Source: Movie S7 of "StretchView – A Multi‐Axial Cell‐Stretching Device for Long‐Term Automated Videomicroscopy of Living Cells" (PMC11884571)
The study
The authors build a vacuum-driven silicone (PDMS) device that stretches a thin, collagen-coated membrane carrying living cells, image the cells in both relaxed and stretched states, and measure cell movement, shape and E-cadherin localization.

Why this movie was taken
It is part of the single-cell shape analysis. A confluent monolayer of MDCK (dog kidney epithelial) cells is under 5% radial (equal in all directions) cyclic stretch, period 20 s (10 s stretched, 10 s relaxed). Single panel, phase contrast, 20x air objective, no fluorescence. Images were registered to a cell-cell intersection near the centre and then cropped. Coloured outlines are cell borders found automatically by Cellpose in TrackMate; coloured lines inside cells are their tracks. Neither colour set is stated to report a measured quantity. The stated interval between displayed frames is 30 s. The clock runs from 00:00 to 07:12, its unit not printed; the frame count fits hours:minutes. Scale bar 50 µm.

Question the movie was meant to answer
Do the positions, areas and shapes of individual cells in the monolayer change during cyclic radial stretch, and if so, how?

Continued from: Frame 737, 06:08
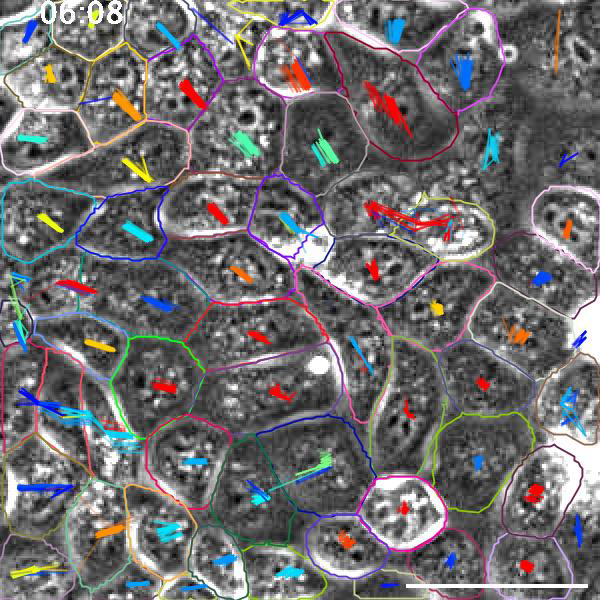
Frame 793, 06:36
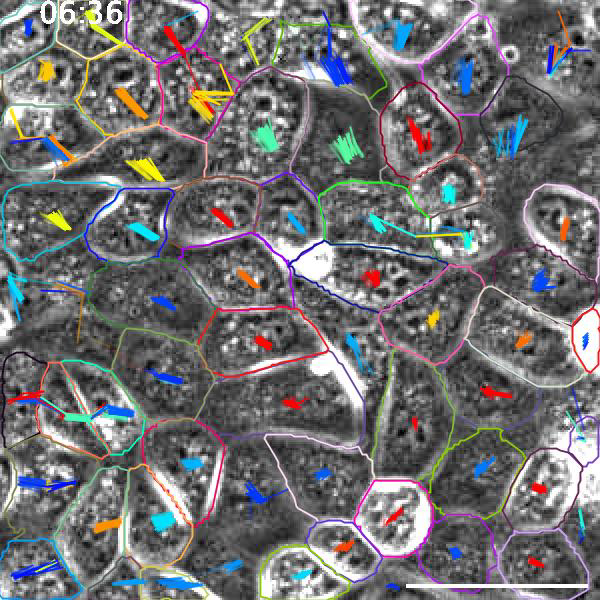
The sheet keeps trading area, now through a cell that draws in its rear. The dark cell near the top, which had advanced into the smooth zone, shortens from about 48 to 27 µm, mostly by 06:26. Its upper left end withdraws while its lower end holds, and its left neighbours occupy the space. Front advance followed by rear retraction suggests crawling, far beyond elastic 5% strain. Faintly granular cytoplasm keeps filling the zone, whose smooth area falls from about 630 to 400 µm², so thin cells probably cover most of it.

Beside the large granular cell, the former bright body loses its halo, probably as cortical tension falls. It and another compact granular patch above it are often outlined separately by 06:30-06:36; small separate cells are likelier than a division, which was not seen. The refractile body at the vertex persists, now enclosed in the lower right cell's outline; that cell could own it as a bleb or lobe, but a remnant of the collapsed central cell is not excluded.

The rounded cell right of centre becomes nearly circular, about 21 µm across, still fully haloed. This prolonged rounding keeps mitotic entry plausible, but no division is visible.

At lower left, a granular cell rounds and bulges about 6 µm into its right neighbour, while a haloed cell near the bottom flattens.

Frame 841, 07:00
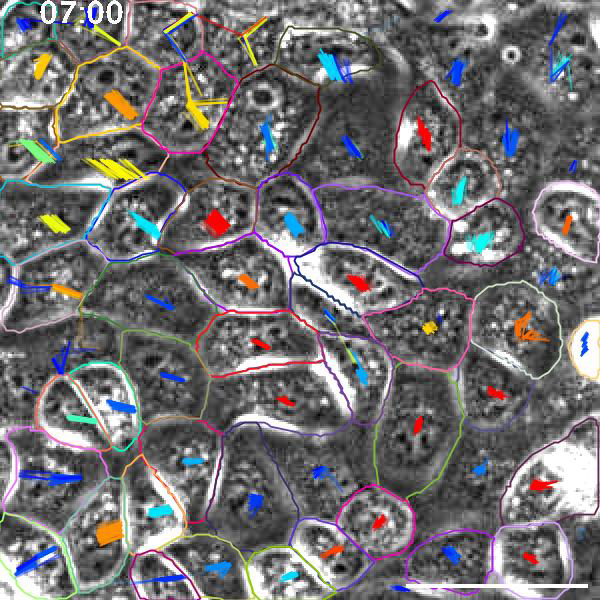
The sheet keeps trading area while its longest-rounded cell relaxes. That cell, right of centre, keeps a full halo until about 06:44, loses much of it by 06:48 and becomes a soft polygon. It stays about 21-22 µm wide and does not visibly divide, so falling cortical tension is likelier than mitosis. The dark cell above it draws its base up into an oval by 06:52. Smooth, dark space then opens between these two and their right neighbours, perhaps a thin lamella, though a gap cannot be excluded.

At the crowded vertex where the central cell collapsed, the refractile body loses its round form after 06:48 and spreads into the left end of its lower right neighbour, strengthening that cell as owner of a relaxing bleb or lobe.

Farther right, an elongated cell shortens from about 33 to 25 µm and rounds. Near the lower right edge, a cell's outline expands into an intensely refractile area; whether that mass belongs to it is unclear. These changes remain uneven among neighbours, unlike radial stretch.

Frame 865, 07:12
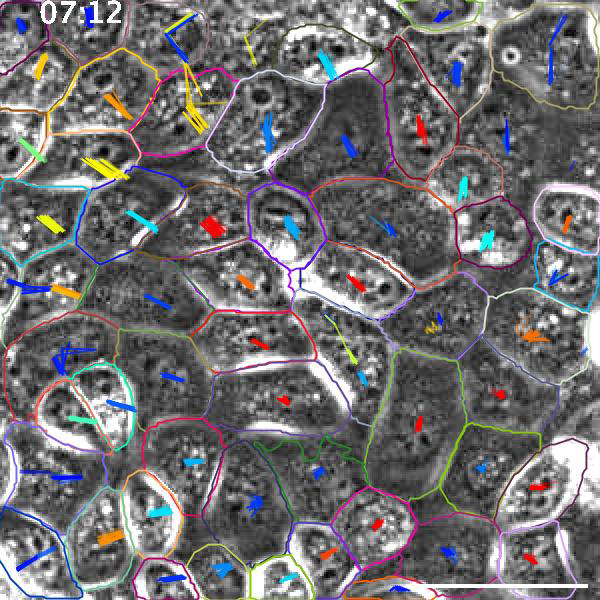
The sheet ends the movie trading area between neighbours, and some smooth dark space now has owners. Right of centre, the broad cell's granular body grows down and right by about 4 µm, and a thin bright margin appears by 07:10 where it meets the cell below. Part of the zone was therefore probably a thin lamella.

The longest-rounded cell becomes a polygon about 23 µm wide by 07:10, without visibly dividing, so transient contraction is the best reading. The oval cell above it turns angular, and the dark space between them is now mostly enclosed within cell outlines, although its surface stays smooth. Near the top, an oval cell loses its left halo, probably flattening; its apparent lengthening depends on flickering outlines.

Overall, short tracks lengthening away from a point at lower right by about 5% of the distance fit reversible radial strain. Over seven hours, junctional tension, contraction and crawling more likely drive the larger, uneven shape changes, including the central cell's collapse at 04:15. Without a matched unstretched sheet, the movie cannot show whether stretch causes them.

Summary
This MDCK sheet behaves as an elastic yet actively remodelling epithelium. E-cadherin junctions and actomyosin, known from other work and unlabelled here, probably couple the cells, while substrate adhesions transmit stretch. Track segments stay short near a point about 55 µm to the lower right of the centre and lengthen outward by roughly 3-6% of the distance, as repeated 5% radial dilation would produce. Over hours, cells change far more than that, and neighbours often change in opposite directions. The central cell narrows markedly by 01:54, widens by 03:39 and tapers by 04:13. At 04:15 it abruptly becomes a bright 17 µm body, and by 04:19 it has lost its rounded outline as neighbours close in. The far-left cell rounds at 04:15-04:20 and becomes polygonal after 05:08. A cell right of centre stays rounded from about 05:04 to 06:44. A compact bright body appears beside the large granular cell at 04:44 and later flattens; it may be a separate small cell. Near the top, a dark cell advances its far border by 06:08, then pulls in its rear by 06:26. Many area trades reverse. I saw no convincing division. The central cell's collapse is a candidate for extrusion or death, without a body seen leaving. Continuous cover is uncertain in some smooth zones.

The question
Partly answered. Positions shift slightly and repeatedly along radial lines, by an amount that fits about 5% linear strain. Frames taken in the same phase of the cycle differ by less than 0.1% overall strain from one minute to the next, so the cyclic deformation recovers each time. Most cells keep their approximate place, with slower drift and some crawling. Individual areas and shapes do change over hours: compare the central cell and its neighbours at 00:00, 01:54 and 04:13, and the flat and rounded cells at 05:28 and 07:12. The changes are uneven, often reversible, and show no obvious common axis. Average area or shape trends are not reliable here, because outlines flicker, merge and disappear. The elastic area change of single cells per cycle is not measured. In the study's unstretched recording, of a different sheet, the junction pattern also shifts over six hours, so slow remodelling need not require stretch, and stretch cannot be assigned as its cause here.

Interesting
1. The central cell collapses within minutes at 04:15, as the far-left cell also rounds. A refractile body gathers at the collapse site from about 05:12. This may be failed or completed extrusion, or contraction with re-spreading; I am fairly sure of the collapse, not its fate. Test with a caspase-3 reporter, a membrane marker and confocal side views, stretched versus static.

2. Cells round for minutes to over an hour and re-spread without visible division (far left, 04:15-05:10; right of centre, 05:04-06:48). This could be sustained cortical contraction, possibly triggered by stretch. I am fairly sure of the rounding, not its cause. Test with myosin and histone reporters, stretched versus static, with and without a ROCK inhibitor.

3. Smooth dark zones open beside retracting cells and some later fill with cell body. The largest, at upper right, grows from about 230 µm² at 04:34 to 920 µm² at 05:37, and thin granular cytoplasm cuts it to about 400 µm² by 06:36. Lamella is likely where it filled, unresolved elsewhere. Test with a membrane reporter, confocal sections and a basal dye-access assay.

4. A small, ring-like round structure persists in the upper-right region from 01:54 to 07:12. It may be a vacuole or intracellular lumen, though attached debris is possible; my confidence is low. Test with membrane and apical markers such as podocalyxin, plus a fluid-phase dye.

